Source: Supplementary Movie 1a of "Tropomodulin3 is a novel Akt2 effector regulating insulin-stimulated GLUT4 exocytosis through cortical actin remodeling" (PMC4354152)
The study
The authors use cultured mouse 3T3-L1 adipocytes to study how insulin signalling through the kinase Akt2, and the actin-capping protein Tropomodulin 3, relate to actin filaments near the plasma membrane and to delivery of the glucose transporter GLUT4 to the cell surface.

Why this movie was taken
It is the mock-treated, no-insulin recording of a control cell (labelled Scr, apparently scrambled shRNA), for comparison with insulin-treated, drug-treated and knockdown cells. Cells were serum starved for 2 h, then imaged live at 37 °C. The single red channel is Lifeact-tdTomato, a marker of filamentous actin. Imaging is by TIRF microscopy (100x objective), which lights only about the lowest 200 nm of the cell, next to the coverslip. Images were taken every 15 s for 30 min; the file repeats frames. One panel, no printed clock or scale bar; the pixel size is not given.

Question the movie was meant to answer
Without insulin, how does filamentous actin at the cell edge and on the ventral surface behave over 30 min?

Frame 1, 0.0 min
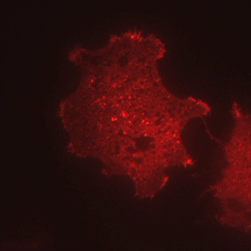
The adipocyte keeps a thin actin cortex beneath its plasma membrane, built by nucleators such as Arp2/3 and formins and limited by capping and disassembly factors; Tropomodulin 3 caps the slow-growing pointed ends. In fat cells generally, insulin acts through PI3K and Akt2 to send GLUT4 vesicles to the surface, and they must cross or use this cortex to fuse. This recording asks what the cortex does without that signal, in a serum-starved control cell.

Even unstimulated, the cell holds polymerised actin in distinct pools. Lifeact is concentrated on the convex lobes, where short spikes and bands suggest small lamellipodia and filopodia, while the concave edges between them are smooth and carry little, probably stretched between adhesion sites. Across the ventral surface, a fine mottled cortex carries brighter puncta, mostly central, which could be endocytic actin patches, podosome-like adhesions or small actin clusters; one marker cannot separate them. The dark gaps are probably places where lipid droplets or other organelles exclude actin, or where the membrane lifts out of the TIRF field. A thin actin-containing strand runs from one lobe toward the neighbouring cell, either a retraction fibre or a bridge. Whether the lobes are advancing or merely holding, a single frame cannot tell.

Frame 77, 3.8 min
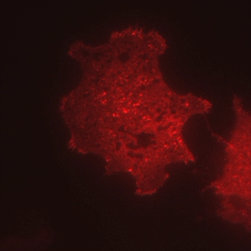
Without insulin, the cell keeps rebuilding its edge actin while gaining almost no ground. Over under four minutes the lobes and the smooth concave edges keep their outline; the slight shift of the cell is a drift shared with its neighbour, not migration. Within that outline, Lifeact moves from site to site. The actin-rich tip facing the neighbour fades within about a minute, the band along the nearby lobe breaks into short spikes, and the lowest lobe loses its side band while its end gains one. Local assembly is probably being offset by disassembly, retrograde flow or retraction, so the lobes look more like holding than advancing.

On the ventral surface, new puncta gather beside the concave edge facing the neighbour from about 1.5 min. The brightest central puncta persist at their places, while others vanish. Persistence favours stable actin clusters or adhesions over single endocytic events, which usually last a minute or so, though repeated events at one site remain possible. The large actin-poor gap widens by roughly a third, so cortex is probably withdrawing around an organelle there or the membrane is lifting. The intercellular strand persists.

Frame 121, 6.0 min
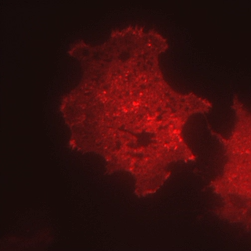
Without insulin, the cell keeps turning over its ventral actin while its outline stays almost fixed. Lifeact puncta at the cell centre regroup into a tighter cluster from about 5.2 min, and the group beside the concave edge facing the neighbour is strongest at 6.0 min. The neighbour also brightens in this last frame, so part of that gain may be a focus or illumination shift. Repeated local assembly at favoured sites, perhaps adhesions, would explain why these regions endure while their individual puncta change.

The large actin-poor gap stays, but the small gaps below it partly fill in, and a thin groove running from it toward the opposite side lengthens early and then persists. Cortex is probably closing around moving organelles or membrane folds, though membrane height could also contribute.

At the edge, the lowest lobe regains a band along its side and the nearby pointed corner brightens, neither with clear advance. Basal assembly thus continues without net spreading.

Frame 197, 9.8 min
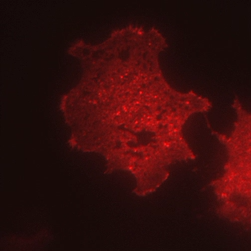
The unstimulated cell keeps redistributing its ventral actin between sites rather than building more of it. The puncta hugging the concave edge facing the neighbour thin out, while just inward of them a compact cluster consolidates from about 7.2 min, peaks near 8.5 min and then weakens without disappearing. Lasting over two minutes, it outlives a typical clathrin-coated pit, which lasts about a minute in 3T3 fibroblasts (PMC2731173). An adhesion-linked or podosome-like assembly would fit, but so would actin on a flat clathrin plaque, which lasts several minutes there. The tight central group has broken into smaller, scattered puncta. The neighbour does not dim alongside, so bleaching or a field-wide illumination drop is an unlikely cause.

The partial filling of the gaps noted earlier did not last: the large actin-poor gap connects with a smaller one below it from about 9 min, and its groove is broader near the gap. An organelle pressing in or membrane lifting away could explain this.

At the edge, the side lobe away from the neighbour gains a rim band as its inner arc fades, and the pointed corner dims. The outline barely moves, so basal actin remodelling still yields no net spreading.

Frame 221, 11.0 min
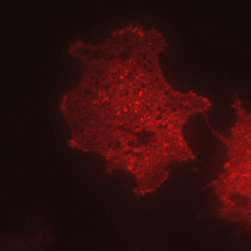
The unstimulated cell is now taking apart some of its brightest ventral actin faster than it replaces it. The compact cluster just inward of the concave edge facing the neighbour holds until about 10.6 min, then breaks into faint spots by 11.0 min. Having lasted some three and a half minutes since it consolidated, it was probably a transient adhesion-linked or podosome-like assembly, though repeated assembly at one site would look similar. Many central puncta also weaken while a few stay bright. The cell dims slightly overall, so some of this loss could be focus or bleaching, but the selective loss suggests real turnover. The actin-poor gap keeps its shape.

At the edge, the lowest lobe loses its side band late but keeps actin at its end, and the pointed corner fades, neither with clear retraction.

The neighbour's thick, beaded arm at the base of the strand thins to a smooth line, while the strand stays connected. Its actin is probably disassembling or withdrawing into the neighbour, perhaps leaving a taut tether.

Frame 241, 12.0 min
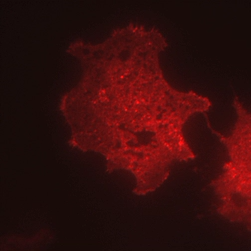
The unstimulated cell starts a new round of ventral actin assembly, this time against the concave edge facing the neighbour rather than at the inward spot where the last cluster broke up. Lifeact puncta appear there from about 11.5 min and form a bright patch against the edge by 12.0 min, while the pointed corner below also brightens. The neighbour brightens a little too, so focus or illumination may add to the last step, but other parts of this cell gain little. Assembly at several neighbouring spots along one edge, perhaps near adhesions under tension, fits this better than a lasting structure.

Elsewhere, one of the brightest central puncta fades, and scattered spots on the side away from the neighbour regroup into a small, ring-like cluster by 11.9 min, at a place where a rosette of puncta had stood earlier. This could be a podosome-like rosette or actin around an organelle.

The intercellular strand becomes kinked from about 11.5 min but stays connected, which weakens my earlier suggestion of a taut tether. At the edge, the broad lobe opposite the lowest one has lost about a third of its rim actin since the start, yet holds its position. The large gap and cell outline hold, so local assembly again brings no net spreading.

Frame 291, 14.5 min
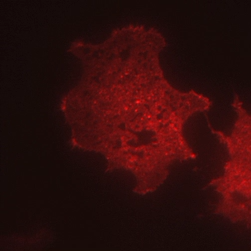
The unstimulated cell again dismantles the ventral actin it had just rebuilt. The patch against the concave edge facing the neighbour stays strong until about 12.4 min, shrinks to a strip by 13.2 min and is mostly gone by 14.5 min. The ring-like cluster loses its bright spots after 12.4 min but does not simply disperse: it opens into a wider, fainter ring still discernible at 14.5 min. A podosome-like rosette opening outward or actin around an organelle could both look like this. Both cells dim, so focus or illumination contributes, but several central puncta stay bright throughout, pointing to selective disassembly and a more stable pool, perhaps adhesion-linked.

Edge actin also shifts: the lobe facing the neighbour rebuilds a continuous band along its free side, strongest near 13 min, the pointed corner and side lobe condense theirs into compact spots, and the lowest lobe loses its side band. The outline still holds.

The neighbour extends a small pointed process toward this cell, and its arm at the strand's base thickens again, so the earlier thinning there was reversible. Basal actin assembly can therefore make local protrusions without added insulin.

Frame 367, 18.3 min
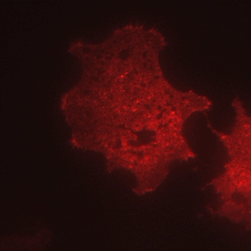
The unstimulated cell is shifting its ventral actin from a few bright puncta toward a more even mesh. The brightest central punctum, which has stood at one spot for about seven minutes, holds until about 17.1 min and then fades, while its neighbours thin out. A pair of puncta farther up the cell persists and brightens by 18.3 min, so bleaching alone cannot explain the loss. The long-lived sites are therefore unlikely to be single coated pits, though even they are eventually dismantled.

Beside the concave edge facing the neighbour, a cluster forms from about 15.3 min at the spot of the 12 min patch and disperses by about 17.1 min. This is another short cycle at that spot, followed by broader brightening of the cortex there. At the border of the actin-poor gap, Lifeact forms a small ring around a dark centre from about 17 min, perhaps actin around an organelle or a membrane invagination. The gap keeps its core while its lower side arm narrows, probably as cortex re-forms or membrane settles back.

The pointed corner's compact spot dims, recovers near 16.4 min, then spreads into a ragged rim without advance. The neighbour's small process becomes shorter and blunter, so that protrusion was transient. The cell's outline still holds.

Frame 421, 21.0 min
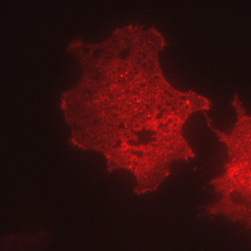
The unstimulated cell is moving its actin assembly to new places, including the groove that has run from the large actin-poor gap since early in the movie. Lifeact puncta gather along the groove from about 19.2 min, fill its middle most fully near 20.5 min, and at 21.0 min still leave only a small isolated hole at its far end. Actin assembly is probably re-forming cortex over a membrane fold or beside a shifting organelle, though membrane settling into the TIRF field could look the same. The large gap itself stays open, and the small actin ring on its border fades after about 20 min.

A punctum forms at the base of the lobe facing the neighbour, faint at 18.8 min and strong from about 19.8 min, at a spot that also held puncta near 4 min and at 8 to 10 min. Reuse of one spot suggests a lasting anchor, either an adhesion-linked cluster or a clathrin plaque, since long-lived clathrin structures (over three minutes) occur in adipose cells (PMC2731173). The pair of puncta higher in the cell persists, marking a slower pool. A diffuse patch above the gap also strengthens, but both cells brighten at 21.0 min, so focus or illumination may contribute.

The lowest lobe gains a spot on its side without advancing, so basal remodelling remains local.

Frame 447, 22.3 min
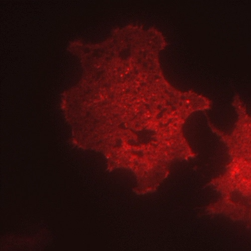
The unstimulated cell reopens the groove it had just filled. From about 21.6 min a thin actin-poor channel again joins the isolated hole to the large gap, and it stays open through 22.3 min. The filling was therefore a brief covering, not a lasting repair of the cortex. The channel returns along the same path, which suggests that a persistent membrane fold or organelle lies there, with thin cortex assembling over it and breaking down again, or the membrane moving in and out of the TIRF field.

Both cells dim slightly, so focus or bleaching probably explains part of the fading patch above the gap. Turnover is still selective: one central punctum fades by 22.1 min, while a neighbouring group strengthens from 21.9 min. The pair higher in the cell becomes a short row of three, and the punctum at the lobe base persists, now beyond two minutes, which supports a slower, perhaps adhesion-linked pool.

The neighbour's arm thins again toward the strand, which stays connected. This cell's outline holds.

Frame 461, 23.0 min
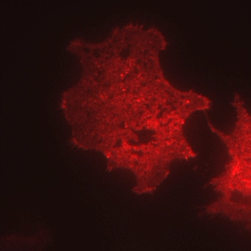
The unstimulated cell begins another round of actin assembly at its favoured site, the concave edge facing the neighbour. A small Lifeact punctum appears on that edge at about 22.6 min and strengthens through 23.0 min, while new puncta cluster just behind the pointed corner below, which does not advance. Both cells brighten in the last frame, so focus or illumination adds to the gain. The edge punctum starts before that step, however, and the central group that had strengthened earlier weakens despite it, so actin is probably still being redistributed locally.

The slower pool endures: the punctum at the lobe base dims slightly but stays in place, and the row higher in the cell remains, its lowest member brightest. This still favours adhesion-linked or otherwise anchored clusters. The thin channel from the large gap remains open, consistent with a persistent fold or organelle beneath it.

The neighbour's compact bright area spreads into a streakier patch, while the strand stays connected. This cell's outline holds, so basal turnover again produces no net spreading.

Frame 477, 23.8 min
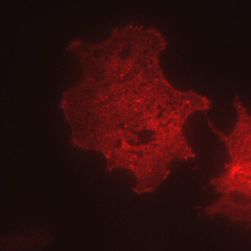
The unstimulated cell abandons its newest round of assembly at the concave edge facing the neighbour before a patch can form. The Lifeact punctum there is still strong at 23.1 min but has largely gone soon after 23.4 min. It was bright for only about a minute in all, so it was more like a single coated pit, which lasts about that long in 3T3 fibroblasts (PMC2731173), or a failed protrusion than the longer-lived patches seen earlier, and my last note made too much of it as the start of a new cycle. The puncta behind the pointed corner fade more slowly, leaving a few spots by 23.8 min without clear retraction.

Both cells dim, so focus or illumination adds to these losses. Yet the punctum at the lobe base stays put, now for about four minutes, and the lowest member of the higher row outlasts its fading partners. This supports separate fast and slow actin pools, the slow one perhaps adhesion-linked.

The large gap, intercellular strand and cell outline all hold.

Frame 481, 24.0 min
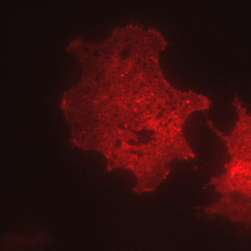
The unstimulated cell keeps turning over its fast actin pool in this single 15 s step, by no more than in a typical step, while its anchored structures stay put. Both cells brighten by over a tenth, so most of the apparent gain is shared illumination or focus. Beyond that, Lifeact gains modestly beside the concave edge facing the neighbour and at the pointed corner below, and small puncta appear near the cell centre. Meanwhile, scattered spots on the side away from the neighbour fade. These opposing changes suggest local assembly and disassembly, but after the brief punctum that failed here, one step cannot show whether the gain will last.

The narrow slits near that edge partly fill, probably as thin cortex re-forms or membrane settles, while the large gap stays open. The punctum at the lobe base persists at about four minutes, still consistent with an anchored cluster. The strand's actin is slightly faint near the lobe, though whether filaments are being lost or the strand is lifting out of the TIRF field is unclear. The outline holds.

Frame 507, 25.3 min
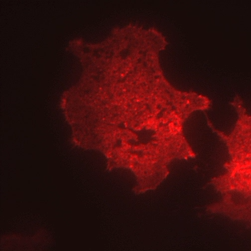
The unstimulated cell completes another build-up of ventral actin beside the concave edge facing the neighbour. Lifeact there is diffuse and slightly dimmer at 24.6 min, then gathers from 24.9 min into a compact patch that is brightest at 25.3 min. The pointed corner below brightens without advancing, and the tip of the lobe facing the neighbour thickens its rim into a crescent, also without advance. The neighbour also brightens in the last frame, so focus or illumination adds to that step, but the patch was already forming. The patch lies where one stood at 6 to 7 min, but farther from the corner than those of 12 and 16 min. This edge therefore holds several spots, some reused, which suggests lasting local cues for actin nucleation, perhaps adhesion or membrane tension.

Meanwhile the central streak of puncta breaks up by about 24.9 min, leaving scattered spots, and the lowest lobe loses actin from its end and side. The punctum at the lobe base, now beyond five minutes, and the lowest member of the higher row persist, supporting an anchored pool.

The strand's actin is again continuous to the lobe, so its faintness at 24.0 min was temporary. The large gap and outline hold.

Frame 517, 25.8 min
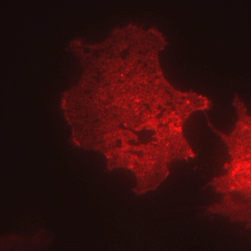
The unstimulated cell holds the edge-hugging part of its new ventral patch while loosening the cortex inward of it and around the large actin-poor gap. Beside the concave edge facing the neighbour, the Lifeact patch looks thinner by 25.8 min and shows short curved bands. Both cells dim together, however, and relative to the rest of this cell the actin against the edge stays as strong as at 25.3 min, so most of the apparent loss is focus or illumination. Only the cortex between that patch and the gap weakens slightly on its own. The pointed corner dims without retracting, and a rim spot gained on the far side of the cell shows that assembly continues elsewhere.

The channel from the gap to the isolated hole widens, along the same path as before. A fold or organelle pushing cortex aside, or membrane lifting out of the TIRF field, would fit.

The punctum at the lobe base and the lowest member of the higher row persist through the dimming, again marking a slower, probably anchored pool. The intercellular strand loses its beads and smooths but stays connected. The outline holds.

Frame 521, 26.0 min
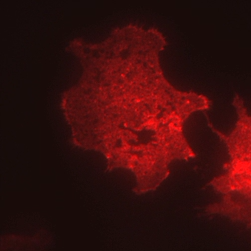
In what is essentially one 15 s step, the unstimulated cell begins to take down the part of its ventral patch nearest the concave edge facing the neighbour and shifts assembly slightly inward. Both cells brighten by about 15%, so the overall gain is probably focus or illumination. Against that rise, Lifeact hugging the edge falls by about a tenth relative to the rest of the cell, while the cortex between it and the large actin-poor gap gains a little. The pointed corner brightens without advancing. The rim spot on the far side of the cell also fades against the trend, so it was short-lived.

The lowest member of the higher row dims, while the punctum at the lobe base stays put, now about six minutes old. The channel from the large gap keeps its path, and the slit below partly fills, as thin cortex re-forms or membrane settles. The intercellular strand becomes kinked and uneven again but stays connected, so its smoothing was brief. The outline holds.

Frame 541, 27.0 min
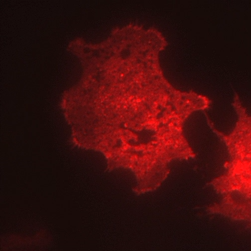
The unstimulated cell moves its ventral actin assembly toward the cell centre while the patch at the concave edge winds down. Around one central punctum, Lifeact gathers into a small cluster from about 26.5 min, which broadens into a spray of puncta by 27.0 min. Both cells brighten in the last frame, so focus or illumination adds to that step, but the cluster was already forming. Against that brightening, the patch above the large gap and the bands at the concave edge facing the neighbour break into finer spots, and the pointed corner dims without retracting. Local disassembly is therefore likely there. The crescent of rim actin at the tip of the lobe facing the neighbour stays strong, again without advance.

The lowest member of the higher row dims until about 26.8 min but recovers by 27.0 min, so its anchored site probably reloads actin rather than holding a fixed amount. The lobe-base punctum persists, now about seven minutes old. The gap and its channel keep their path.

The lowest lobe loses its side band but keeps actin at its end. The neighbour extends a fine, filopodium-like spike that is clear from about 26.5 min through 27.0 min, while this cell's outline holds.

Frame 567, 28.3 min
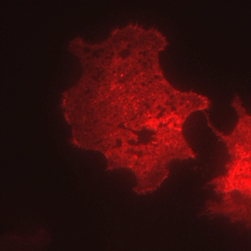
The unstimulated cell swings its ventral actin assembly back from the centre toward the concave edge facing the neighbour. The central spray of Lifeact puncta thins by 27.6 min and has largely dispersed by 27.9 min. From about 27.6 min a dense band forms between the large actin-poor gap and that edge, and it lasts through 28.3 min. The rest of the cell dims, so focus or illumination cannot easily explain this gain; the winding-down I described there was only a pause. A small cluster below the higher row, clearest at 28.1 min, is already weakening.

The lobe-base punctum fades from about 27.9 min and is nearly gone by 28.3 min, after some eight minutes. Even this slow, probably anchored pool therefore turns over, while the row's lowest member persists.

The neighbour's fine spike persists to about 27.8 min and then retracts or fades to a trace by 28.3 min. The neighbour's body keeps a broad actin-rich area that is about twice as bright as this cell, up from about a quarter brighter at the start; some of it is clipped, so its rise is a minimum. Without added insulin, one cell can thus gain ventral signal while the next does not. This cell's gap, channel, strand and outline hold.

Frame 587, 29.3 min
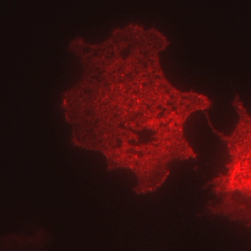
The unstimulated cell begins to wind down its latest round of ventral assembly at the favoured site. Between the large actin-poor gap and the concave edge facing the neighbour, the dense Lifeact band holds its place through 29.1 min, loosening into separate clumps, then fades by 29.3 min. Both cells dim in that last step, so focus or illumination probably explains part of the drop. Against this dimming, a central punctum becomes sharp and the rim spot on the lobe away from the neighbour brightens, so local assembly continues elsewhere.

The small cluster below the higher row disperses, as its weakening suggested. The row's lowest member stays in place but dims at the end, still consistent with an anchored site that varies its actin load.

The lowest lobe regains its side band without clear advance, and the intercellular strand stays connected. The gap, its channel and the outline hold, so near the end of the recording basal actin is still turning over locally without net spreading.

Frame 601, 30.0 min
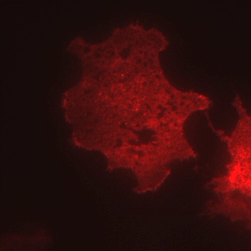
The unstimulated cell ends the recording by dispersing and dismantling its last ventral build-up beside the concave edge facing the neighbour. The Lifeact band between the large actin-poor gap and that edge stays in clumps, shifts toward the edge near 29.8 to 29.9 min, then falls to a remnant by 30.0 min. This cell dims as a whole while the neighbour does not, so field-wide illumination or bleaching is an unlikely cause; actin loss or the membrane rising slightly in the TIRF field would fit. Even so, the row's lowest member stands out sharply again from 29.8 min, consistent with an anchored site reloading actin. The central punctum is lost by 29.8 min, and a small cluster appears just below its place at the end, so assembly there has probably moved on.

The far-side rim spot weakens while the corner below it brightens, and the lowest lobe keeps its side band, all without advance. The strand kinks near the neighbour but stays connected.

Over 30 min without added insulin, actin keeps turning over locally while the cell's footprint stays within a few per cent of constant. Whether insulin changes this needs the paired recordings.

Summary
The serum-starved adipocyte keeps a thin ventral actin cortex that it constantly dismantles and rebuilds, with probably balanced assembly and disassembly. Early on, Lifeact marks bright central puncta and actin-rich lobes between smooth concave edges (0.0 min). Edge actin moves between lobes, but the outline barely changes; a slow early shift is drift shared with the neighbour. Beside the concave edge facing the neighbour, ventral actin builds up and disperses repeatedly, around 2, 6 to 7, 12, 16, 25 and 28 min, at several neighbouring spots. By 18.3 min the brightest central puncta have given way to a more even mesh, though some had stood for seven minutes or more. Other puncta last too: one at a lobe base persists from about 20 to 28 min, and one in the upper row flickers in place to the end. The large actin-poor gap widens in the first minutes and endures, while its groove fills by about 20.5 min and reopens from 21.6 min. By 30.0 min, central puncta are sparser, but the cell as a whole is about as bright as at the start, after a rise that peaked near 27 min in both cells.

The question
Without insulin, filamentous actin remains dynamic but brings no net spreading: the footprint stays within about 4%. At the edge, bands and spikes form and fade on lobes that hold their position. Total rim actin, relative to the cell's own brightness, stays nearly constant while individual lobes change: the broad lobe opposite the lowest one loses about a third in 12 min, and the lowest lobe's end gains about half in the first 4 min. On the ventral surface, puncta and patches turn over locally, with build-ups at 12.0 and 25.3 min and losses at 14.5 and 30.0 min. I see no sustained rise in cortical actin in this cell, but the middle of the neighbour goes from about 1.3 to 2.3 times this cell's brightness, so cells differ even without insulin.

The movie answers the question clearly for this one cell's outline and local turnover, but only partly overall. Brightness changes shared by both cells blur total actin, 15 s sampling can miss fast events, and one cell may not be typical. Insulin's effect cannot be judged here.

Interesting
First, actin assembly returns irregularly to a zone beside the concave edge facing the neighbour. At least two spots in it are reused: one at 6 to 7 and 25 min, another, nearer the corner, at 12 and 16 min. Adhesions, membrane tension or contact through the strand could provide persistent cues. I am fairly sure of the recurrence, but not the cause. Co-imaging paxillin and Arp2/3, cutting the strand by laser, or inhibiting myosin II would test this.

Second, the groove closes and reopens along the same path. A fold or lipid droplet may lie there, with cortex transiently covering it. I am confident of the path but unsure of the mechanism. A membrane dye, a droplet dye and multi-angle TIRF would separate cortex loss from membrane lifting.

Third, the upper-row punctum stays at one place, after drift correction, from about 8.5 min to 30.0 min, suggesting an anchored actin site. That far outlasts a coated pit (about a minute) and most clathrin plaques (four to five minutes on average in 3T3 fibroblasts, PMC2731173), so it is probably one anchor that reloads actin or a site of repeated events. Faster imaging with clathrin, caveolin and adhesion markers, plus FRAP, would tell these apart.

